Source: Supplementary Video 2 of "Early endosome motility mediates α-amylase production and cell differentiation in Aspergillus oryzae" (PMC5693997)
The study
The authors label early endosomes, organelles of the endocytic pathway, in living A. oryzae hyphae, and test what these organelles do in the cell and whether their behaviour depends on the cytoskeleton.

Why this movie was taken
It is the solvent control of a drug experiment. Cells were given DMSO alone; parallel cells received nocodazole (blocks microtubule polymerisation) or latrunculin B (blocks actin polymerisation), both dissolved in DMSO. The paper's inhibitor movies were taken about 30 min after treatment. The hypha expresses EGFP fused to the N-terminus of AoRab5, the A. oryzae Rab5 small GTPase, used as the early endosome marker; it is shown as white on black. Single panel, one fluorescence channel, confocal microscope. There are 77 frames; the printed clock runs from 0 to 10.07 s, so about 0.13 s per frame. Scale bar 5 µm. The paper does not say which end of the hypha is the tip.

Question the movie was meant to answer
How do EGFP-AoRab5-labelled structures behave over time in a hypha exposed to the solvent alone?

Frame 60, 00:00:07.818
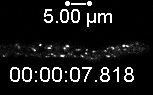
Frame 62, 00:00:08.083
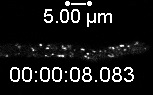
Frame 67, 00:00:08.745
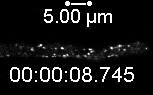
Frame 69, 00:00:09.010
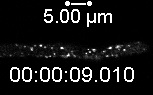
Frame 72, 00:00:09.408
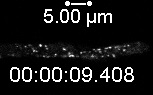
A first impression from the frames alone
The brightest endosome body on this edge loosens into a diffuse patch and is replaced by a row of small dim puncta. At 8.2 s EGFP-AoRab5 marks a very bright, compact, elongated body. At 8.6–8.75 s a thin dim bridge seems to join it to a bright neighbour about 1.5 µm away. By 8.9–9.1 s it is a broad, soft patch, and by 9.4–9.7 s several small puncta line the same edge. A parked endosome about 1–1.5 µm away stays sharp throughout, so a whole-field focus shift is unlikely. Inference: a large endosome or tight cluster may be tubulating and breaking up, or a cluster may be dispersing. Unlike the usual brief contacts, it does not open into two clean puncta but passes through a diffuse, bridged intermediate. Early endosomes are known to tubulate and divide during cargo sorting, but fission is not resolved here, and local movement out of focus remains possible.

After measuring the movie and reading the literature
A travelling bright endosome blob loosens and dims
In one fungal hypha, one bright blob of early-endosome marker that had formed where moving dots met travelled for about a second, spread into a soft patch and thinned into small dots, most simply because a temporary cluster came apart, although break-up of a single organelle was not ruled out.

The mechanism is untested: a single-channel, single-plane movie cannot tell a dispersing cluster from a dividing endosome, and this is one event in one hypha.

The change itself is in the pixels. A very bright body on the upper edge loses its peak (top-five-pixel mean 253 at frame 63, 119 at frame 72), while the parked endosome beside it keeps its width and does not fade. The fitted width rises from about 0.84 to 1.1-1.4 pixels with no measurable loss of light until frame 70; light then falls by about half. A field-wide focus shift is out. The starting brightness is clipped, so conservation cannot be stated exactly, and the later loss leaves room for some material to leave focus.

The history changes the reading. By eye in the kymograph, tracks from both sides meet near x = 125-130 at about frames 45-57. The bright mass then leaves at up to about 2 µm/s, leaves one spot behind, slows near x = 119 and loosens. The dim bridge lies over a faint spot that was already there. The later row of dots mixes an older stationary spot, a leftward remainder, a dot that left rightwards and possibly a new arrival.

Two similar events can be seen in the same hypha: a tip-side blob in frames 16-30 and a soft patch in frames 13-23. Counts across movies are weaker. Bright spots dimmed or left in 4 of 28 runs here, 9 of 59 in the untreated movie and 0 of 18 in nocodazole, but the detector missed the target, and 2 of 3 detections inspected were intact movers. These counts show turnover only.

The best explanation is a short-lived cluster of motile endosomes that assembled by convergence and came apart, about 65%. Against it, a single broad source fits frame 70 better than two to four points. Fission of one endosome, and local movement out of focus, each remain possible.

The source paper's Fig. 1E DMSO kymograph is drawn from this movie, as far as matching by eye can show. It labels the right end as the tip and plots this body as a fat track that moves away from the tip and ends, without comment. Bidirectional endosome traffic in fungi is well known, and meeting and parting of Rab5 vesicles is reported in worms and mammalian cells. I found no paper on such dispersal in hyphae, but searches covered titles and abstracts only. The event is real, modest and probably ordinary traffic.

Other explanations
1. One endosome tubulating or dividing: about 15%. For: broad, elongated intermediate without light loss; one broad source fits f70 best; endosome fission is established in animal cells. Against: the body formed from converging dots moments earlier, and the apparent bridge overlies an older dim spot. Fusion followed by fission would fit both.

2. Part of the body leaving the focal plane: about 15% as the main cause, and likely a contributor after f70 because fitted flux halves. Against as the main cause: light held while width rose in f68-70, and the parked spot stayed sharp. Local axial movement is not excluded.

3. Loss of Rab5 from the membrane (Rab conversion): about 3%. Against: dimming within about 1 s with broadening.

4. Compression, clipping or splice artefact: about 2%. Frame-to-frame differences are ordinary here, but clipping hides the true starting brightness.

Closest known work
Nearest opened: PMC9359993 (passages): kiss-and-run of Rab5 vesicles with sorting endosomes in C. elegans and mammalian cells, residence times with 4 or 7 s periodicity. Same: Rab5 structures meet and part. Differs: two markers, other organisms, longer contacts. What is left as new: one example in an A. oryzae hypha of a bright mass that forms, travels and loosens within about 3 s through a diffuse stage, mechanism unresolved.
- PMC5693997 (source, passages): plots the track in Fig. 1E without comment.
- PMC4148197 (opened, passages): fungal early endosome review; bidirectional microtubule motility, kinesin-3 and dynein, Yup1-mediated fusion of transport vesicles. No dispersing clusters in passages read.
- PMC8303533 (opened, passages): A. oryzae review; nocodazole-sensitive endosome movement.
- PMC3167862 (opened, passages): GFP-Rab5 tracking in human cells; cites work on motor tug-of-war and fission.
- PMC8041880 (opened, passages): model paper quoting fission in 30% of tracked endosomes.
- PMC3091875 and PMC5415202: seen in search results only, not opened.

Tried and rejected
- First fixed-strip photometry used one cytoplasmic background and went negative at the cell edge; replaced by a per-pixel 15th-percentile background.
- The body and neighbour boxes share a border that the neighbour crosses, so the gain in the left box (850 to 1,650) is not proof of transfer.
- The kymograph in a check failed; redone in a check.
- Dispersal detectors both missed the target, so they fail the positive control; zero detections under nocodazole is therefore weak. 2 of 3 inspected detections were intact movers.
- Fixed-width point fits gave 2-3 sources in the patch, but a check shows a broad or elliptical source is as good or better in f68-72; no number of parts is claimed.
- Wide-spot counts: 27 in this movie (77 frames), 12 in NOC (113 frames), 188 in S1 (82 frames). S1 is inflated by persistent soft bodies. Soft spots do occur under nocodazole, so a soft look alone is not evidence of dispersal.

